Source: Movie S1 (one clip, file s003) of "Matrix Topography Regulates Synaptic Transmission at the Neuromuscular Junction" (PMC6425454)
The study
The authors grow mouse myoblasts (primary or C2C12 line) into myotubes on Matrigel-coated poly(urethane acrylate) that is flat or has grooves 200 or 1600 nm wide. They plate mouse cortical neural stem cells on top, coculture for about 7 days, and ask whether the substrate matters for the neuron-muscle interface.

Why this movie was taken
It belongs to the functional tests, in which cultures are filmed on an inverted microscope while glutamate (excitatory neurotransmitter) or curare (acetylcholine receptor blocker) is added. Control cultures have no neural stem cells. Transmitted light, one panel, no fluorescent marker; black borders are not part of the field. Recorded at 30 fps; many file frames are repeats. No clock, scale bar or label. Unsure: myoblast type, drug, time of addition, presence of neural cells, and groove width (probably a grooved substrate).

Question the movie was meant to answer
Do the myotubes move, where in the field, and does their movement change during the recording?

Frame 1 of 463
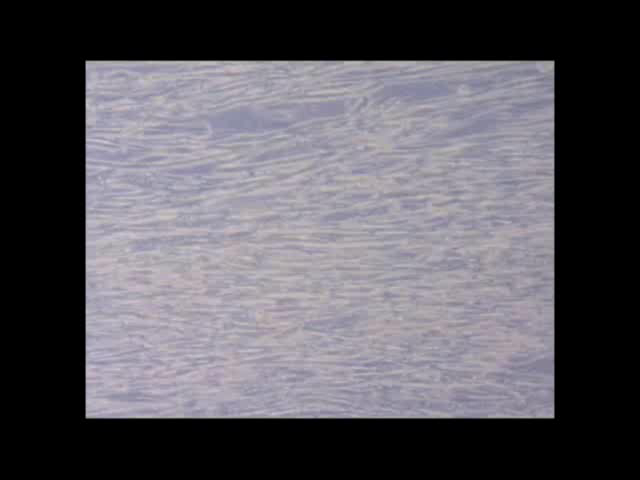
The culture is a sheet of skeletal muscle fibres in the making: myoblasts have lined up, fused into multinucleate myotubes and now lie side by side as long, thin, nearly parallel strands. Such uniform orientation over the whole field fits contact guidance, in which focal adhesions and actin align with grooves beneath the Matrigel, so the substrate is probably grooved. The sheet is dense but incomplete, with smooth, elongated gaps between bundles where few or no cells lie; near these gaps some bundles run slightly oblique to the rest.

In a working neuron-muscle unit, glutamate excites motor neurons, their terminals release acetylcholine, and receptors on the myotube depolarise it. Calcium then leaves the sarcoplasmic reticulum and myosin pulls on actin, shortening the cell. Glutamate should therefore drive twitching mainly through neurons, whereas curare should stop twitching that depends on acetylcholine receptors. Myotubes can also twitch spontaneously, so movement alone would not prove innervation.

Small rounded bodies sit among the strands, but without a marker I cannot tell neural cells from unfused myoblasts or debris, and no neurites can be identified. The myotubes look intact and attached; a single frame cannot show whether they are quiet or contracting.

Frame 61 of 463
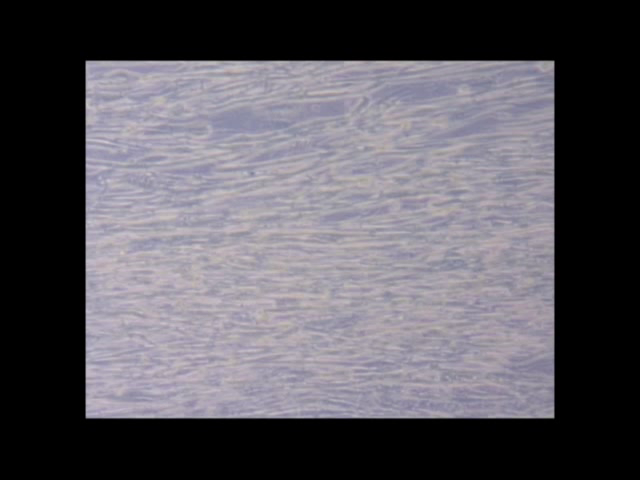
A few myotubes are already twitching within these first two seconds, while most of the sheet stays still. The oblique bundle that runs past the small dark body and on beside the forked strands at the end of the large gap jumps at about 1.1 s and again at about 1.7 s, and each time it is back in place in the next picture. The shift is smaller than a strand is wide, but its outer parts draw toward each other, as expected of a shortening cell. At the second twitch a neighbouring oblique bundle, reaching toward the next cell-free gap, moves too.

Each twitch is over in about 0.2 to 0.4 s, so calcium is probably released in brief bursts and pumped back quickly, and at least these fibres have working sarcomeres. The hooked cell end and the strands deeper in the sheet hold their places.

Twitching alone does not show innervation. Spontaneous activity, a neural input or glutamate already in the bath could each drive it. Loose bodies also drift over the sheet, so the medium is moving. The picture is too coarse in the first half second to judge.

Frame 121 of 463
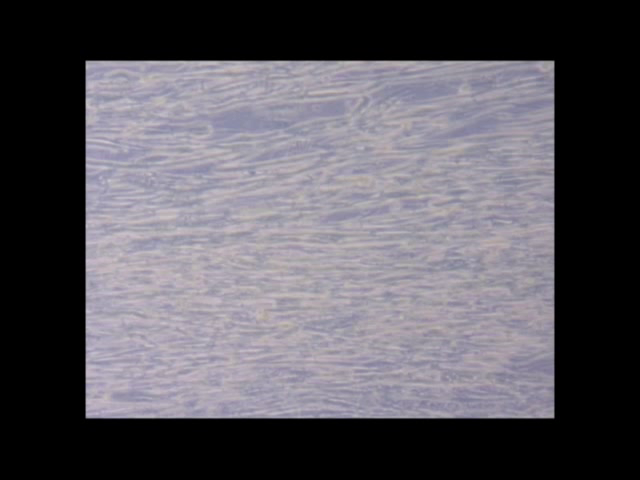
The oblique bundle beside the forked strands keeps twitching through the fourth second. It jumps at about 2.3 s, at 3.1 to 3.3 s (one long or two fused twitches) and at 3.9 s, returning to the same rest position each time. The two outer stretches of the bundle, either side of its middle near the forked strands and past the dark body, move in the same pictures. Together they span more than half the field, so one long myotube, or several mechanically joined ones, probably contracts as a unit.

Twitches of nearly constant size suggest an all-or-none trigger, such as an action potential that spreads along the membrane and releases calcium throughout the fibre. The rhythm is roughly one to two per second. The neighbouring bundle moves only weakly.

Most strands, including the hooked cell end, keep their places, so the activity belongs to particular fibres and does not spread through the sheet. Pictures refresh only about five times a second, so very short twitches could be missed. The rhythm still does not tell a spontaneous pacemaker from neural drive.

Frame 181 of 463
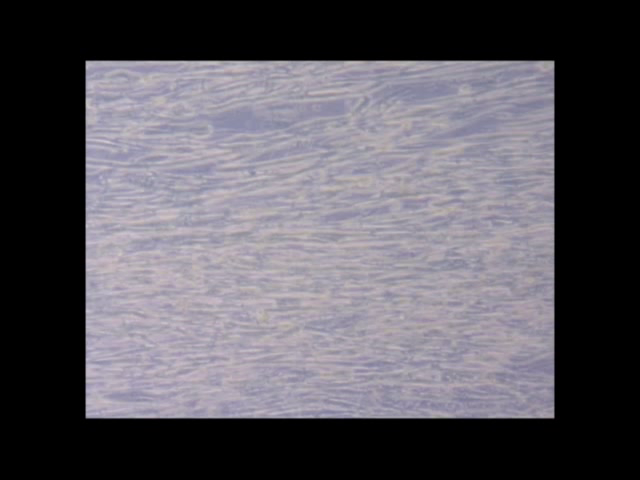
Two bundles now twitch to different rhythms. The oblique bundle beside the forked strands jumps at about 4.3, 4.9 and 5.7 s, the middle twitch smaller than the others. The neighbouring bundle that reaches toward the next gap moves weakly at about 4.5 s and strongly at about 5.1 s, when the first is at rest.

Fibres that merely dragged each other would move together, so each bundle probably has its own trigger. Myotubes that pace themselves would do this, and so would fibres reached by different neural inputs. Twitches of the first bundle have come 0.4 to 0.8 s apart so far, a fairly steady rhythm.

The strands along the groove axis deeper in the sheet show little or no clear motion. They could be less excitable, less mature or held more firmly by neighbours, and stillness alone cannot separate these. The active fibres keep their length between twitches, so there is no contracture. If curare is present it has not silenced these bundles, and without a seen addition the rhythm cannot be credited to glutamate.

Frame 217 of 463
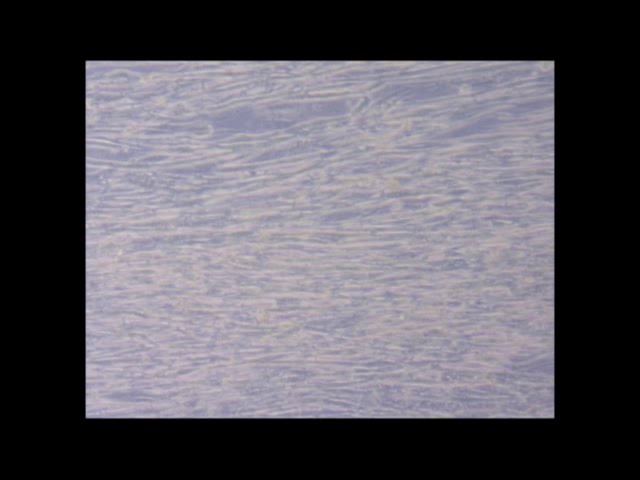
The first bundle falls silent and the second begins a longer movement. The oblique bundle beside the forked strands twitches at about 6.3 s and then rests for the remaining second, already longer than any of its earlier pauses. The neighbouring bundle starts to shift at about 6.9 s and is still displaced at 7.2 s, instead of springing back by the next picture as in its earlier twitches.

A twitch that outlasts its usual time suggests that calcium is cleared more slowly or that several triggers follow each other closely, so that contractions fuse. The pictures cannot separate these. The pause in the first bundle may be chance variation of a self-paced fibre, a lapse in its input, or an early drug effect; nothing visible marks an addition.

The rest of the sheet keeps its shape. A very slow creep carries the whole field along the fibre axis almost equally everywhere, so it fits stage or dish drift better than a contracture. Since two bundles contract here, working sarcomeres are present in at least some fibres.

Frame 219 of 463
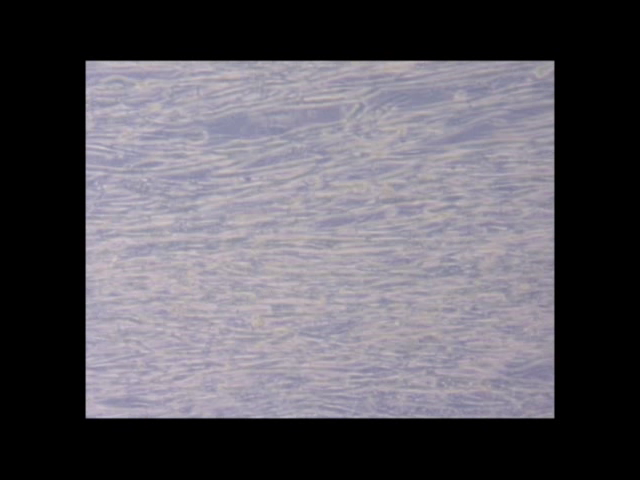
The whole culture shifts as one piece between two successive pictures, about a fifth of a second apart. The hooked cell end, the dark body and the bright body in the lower sheet move together, by about 1.6% of the field width, and the strands between them keep their spacing and curvature.

Shortening myotubes would pull mostly along their own axis, by different amounts from place to place, as the twitching bundles do. This shift is nearly equal everywhere, is largest across the fibres and carries the cell-free gaps too, so the dish or stage was probably nudged.

Contraction has not stopped, however. Relative to its surroundings, the bundle that began to shift at about 6.9 s is still displaced just after the jolt, while the bundle beside the forked strands is at rest. The long movement began before the nudge, so the nudge did not start it.

A touch while adding drug could cause such a nudge, but no pipette or fluid front is visible, so whether glutamate or curare has just arrived is a guess.

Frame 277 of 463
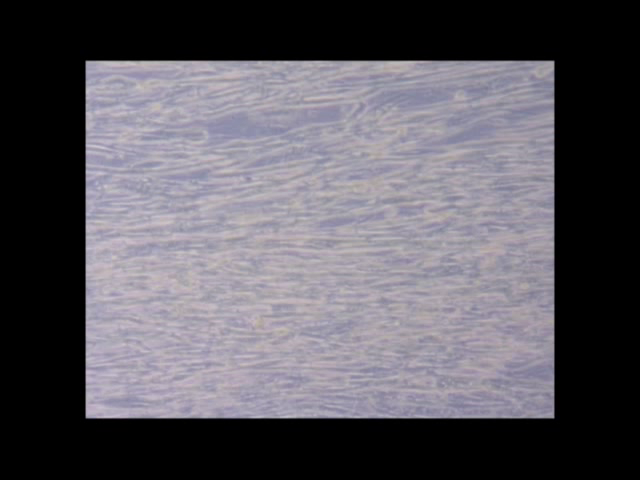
The sheet stays where the jolt left it, and its active bundles go on contracting. The bundle near the next gap, displaced since just before the jolt, relaxes by about 7.8 s after roughly a second. The bundle beside the forked strands ends a pause of about 1.6 s with a twitch at about 7.9 s, then makes a longer one at 8.4 to 8.7 s that fades over the next half second. The bundle near the next gap twitches again at about 9.0 s.

Twitches that recover fully while the rest of the sheet does not spring back separate the two kinds of motion. The fibres contract and relax, whereas the jolt moved the dish or stage. The slow fade of the longer twitch suggests that calcium was cleared more slowly there, or that a few weaker triggers followed.

The first bundle's pause began about a second before the jolt, so the jolt cannot have caused it. If drug came with the jolt, which remains a guess, curare has not silenced these fibres and glutamate has not started a visible sheet-wide contraction.

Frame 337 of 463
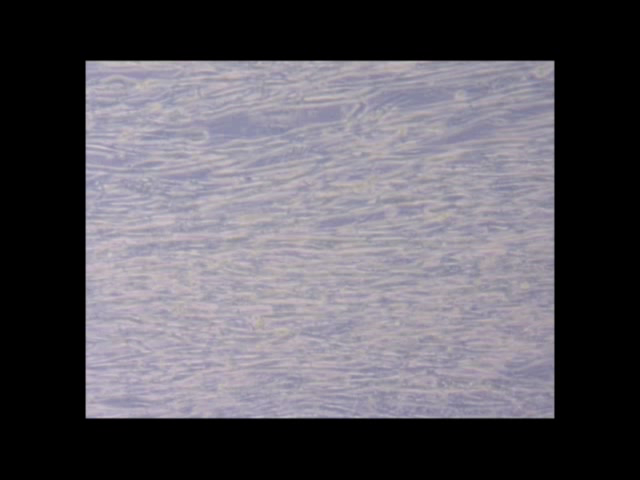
A new bundle joins in with one strong twitch. At about 11 s the strands between the hooked cell end and the dark body jerk by up to about 0.4% of the field width and are almost back in place at the next picture. These strands had shown no such movement earlier. In that same picture the bundle beside the forked strands twitches as well, which may be chance, a mechanical tug or a shared trigger.

That bundle had been silent for about 1.6 s before resuming, with twitches at about 10.2, 10.6 and 11.0 s. The bundle near the next gap twitches at about 10.0 s. Another oblique bundle deeper in the sheet shifts from about 9.2 to 9.5 s and again at about 10.4 s.

More than two fibres can therefore contract, and some fire only rarely. This comes nearly four seconds after the jolt, and one isolated event is too little to call a drug response. Glutamate acting through neurons could recruit fibres in this way, but so could sporadic self-firing. Continued twitching argues against a full curare block of fibres that depend on acetylcholine receptors.

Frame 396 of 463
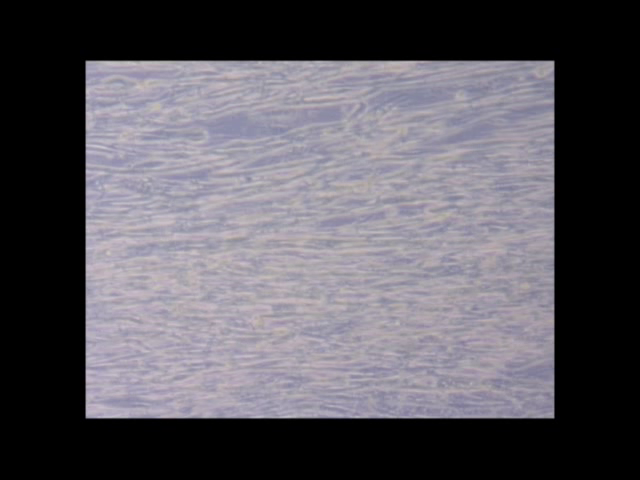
The active bundles keep twitching, now less often. The bundle beside the forked strands jumps at about 11.6 s, rests for some 1.4 s and jumps again at about 13.0 s. The bundle near the next gap moves in both of those pictures and weakly in between, at about 12.2 s. The strands near the hooked cell end, which jerked just before, stay still.

The two main bundles coincide twice here, although earlier they mostly did not. With so few events this could be chance; a shared neural input or a pull passed between neighbours could also line them up. Simultaneous movement is therefore weak evidence for innervation.

Each fibre returns to its rest position, so there is no slow contracture and no loss of attachment. The first bundle's twitches keep about the same size even as the gaps lengthen, so the trigger seems to become less regular while the contractile machinery still responds in full. Nearly six seconds after the jolt, the activity has neither stopped nor spread to the sheet as a whole.

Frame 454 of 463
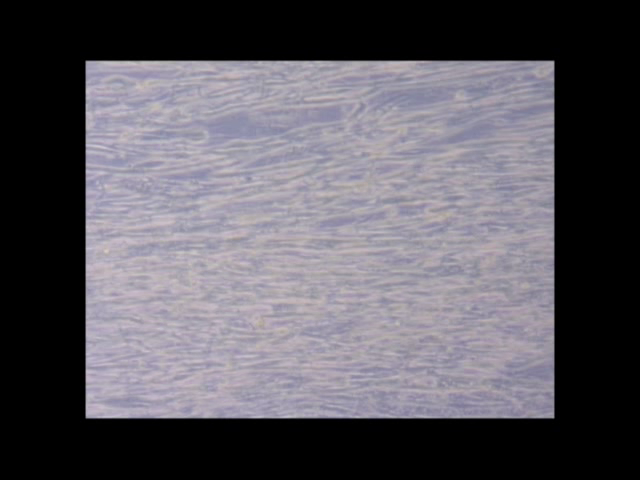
Twitching continues to about fifteen seconds, almost eight seconds after the jolt. The bundle beside the forked strands makes a half-sized twitch at about 14.0 s and a full one at about 14.6 s, and the bundle near the next gap twitches at about 15.0 s. Most other strands keep their places, with only weak movement deeper in the sheet.

The first bundle has now made nine clear twitches since the jolt, 0.4 to 1.8 s apart, against nine in the first 6.3 s at 0.4 to 0.8 s. Its rhythm has loosened, but the change began with a pause before the jolt, and the moving share of the whole sheet is about the same before and after. No clear onset or stop of activity therefore marks a drug effect.

The culture is excitable and contractile in a few fibres. Other work shows both possibilities for such twitching: primary mouse myotubes can start contracting before neurons are added [PMC3276509], whereas one human line twitched only with neural tissue [PMC7599749]. Movement here therefore leaves innervation open.

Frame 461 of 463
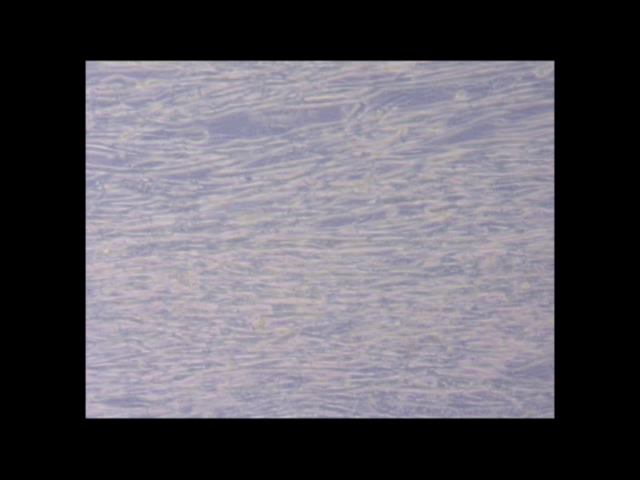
The myotubes show no clear twitch in this last quarter-second. The bundle near the next gap, which moved at about 15.0 s, is back at rest, and the bundle beside the forked strands, the hooked cell end and the dark body stay in place.

This quiet means little. The interval holds only two separate pictures, about a fifth of a second apart, with the other frames repeats. The main bundles have often rested for half a second to nearly two seconds between twitches, so an interval this short would usually fall between events. A brief twitch could also come and go between the two pictures.

The relaxed bundle shows that its calcium was cleared and its neighbours or substrate pulled it back. The sheet ends attached, with its active fibres probably still able to contract. Neither a block nor a loss of excitability can be inferred from this pause.

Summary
Myoblasts have aligned and fused into a dense sheet of nearly parallel myotubes, probably guided by grooves that orient their adhesions and actin. In such a sheet, a myotube moves when depolarisation releases calcium from the sarcoplasmic reticulum and myosin pulls on actin. Acetylcholine from a neuron can start this, glutamate can drive the neuron, and curare can block the receptor. Spontaneous activity can also cause twitching.

A few bundles twitch repeatedly throughout the recording, by less than the width of a strand, while most of the sheet stays still. The most active one runs past the dark body and beside the forked strands. It twitched nine times in the first 6.3 s, 0.4 to 0.8 s apart, paused for about 1.6 s, then twitched nine more times at looser intervals of 0.4 to 1.8 s. A neighbouring bundle mostly kept its own rhythm. At about 7.3 s the whole culture jumped together between two pictures a fifth of a second apart, largely across the fibres and with spacing preserved, so the dish or stage was probably nudged. There was no contracture or detachment. Drug exposure and innervation remain unknown.

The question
Yes, some myotubes move. The clearest motion lies in oblique bundles near the cell-free gaps, with weaker motion deeper in the sheet. Frames 28 and 34 show rest and twitch beside the forked strands, frames 342 and 350 the same after the jolt, and frame 332 a single strong twitch between the hooked cell end and the dark body. Frame 219 shows the shared jump, which is not contraction.

The movement changes modestly: the main bundle becomes less regular and another bundle fires once, but the moving share of the sheet is about the same before and after the jolt. The main bundle's pause began about a second before it. The movie therefore shows contractile fibres but no clear drug effect. Only about five new pictures arrive each second, so twitch shape is poorly resolved, rates may be underestimated and very brief twitches could be missed. Twitching could be spontaneous or neural. In other work, primary mouse myotubes began contracting before neurons were added [PMC3276509], and in a spinal cord coculture glutamate raised and tubocurarine halted twitching [PMC7599749].

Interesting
1. Neighbouring bundles twitch to mostly separate rhythms, and the clearest movers are oblique bundles near gaps. Each may have its own pacemaker or input, and fibres off the groove axis may be less restrained by neighbours. I am confident of the separate rhythms and unsure of the cause. Calcium imaging with tetrodotoxin and then curare would separate self-pacing from neural drive.

2. The bundle near the next gap stayed displaced for about a second, from just before the jolt until about half a second after it, though its other twitches were usually brief. Closely spaced triggers may have fused, or calcium may have been cleared slowly. I am fairly sure of the long movement and unsure of its origin. Fast calcium and force imaging would test this.

3. A small bright body near one edge drifts along the sheet by about 4% of the field width, both before and after the jolt, and several other loose bodies drift the same way faster in the first few seconds. They are probably loose cells or debris carried by a slow current that was present before the jolt, so this drift does not mark drug addition at that moment. My confidence is moderate. Tracer beads and a viability dye would test it.

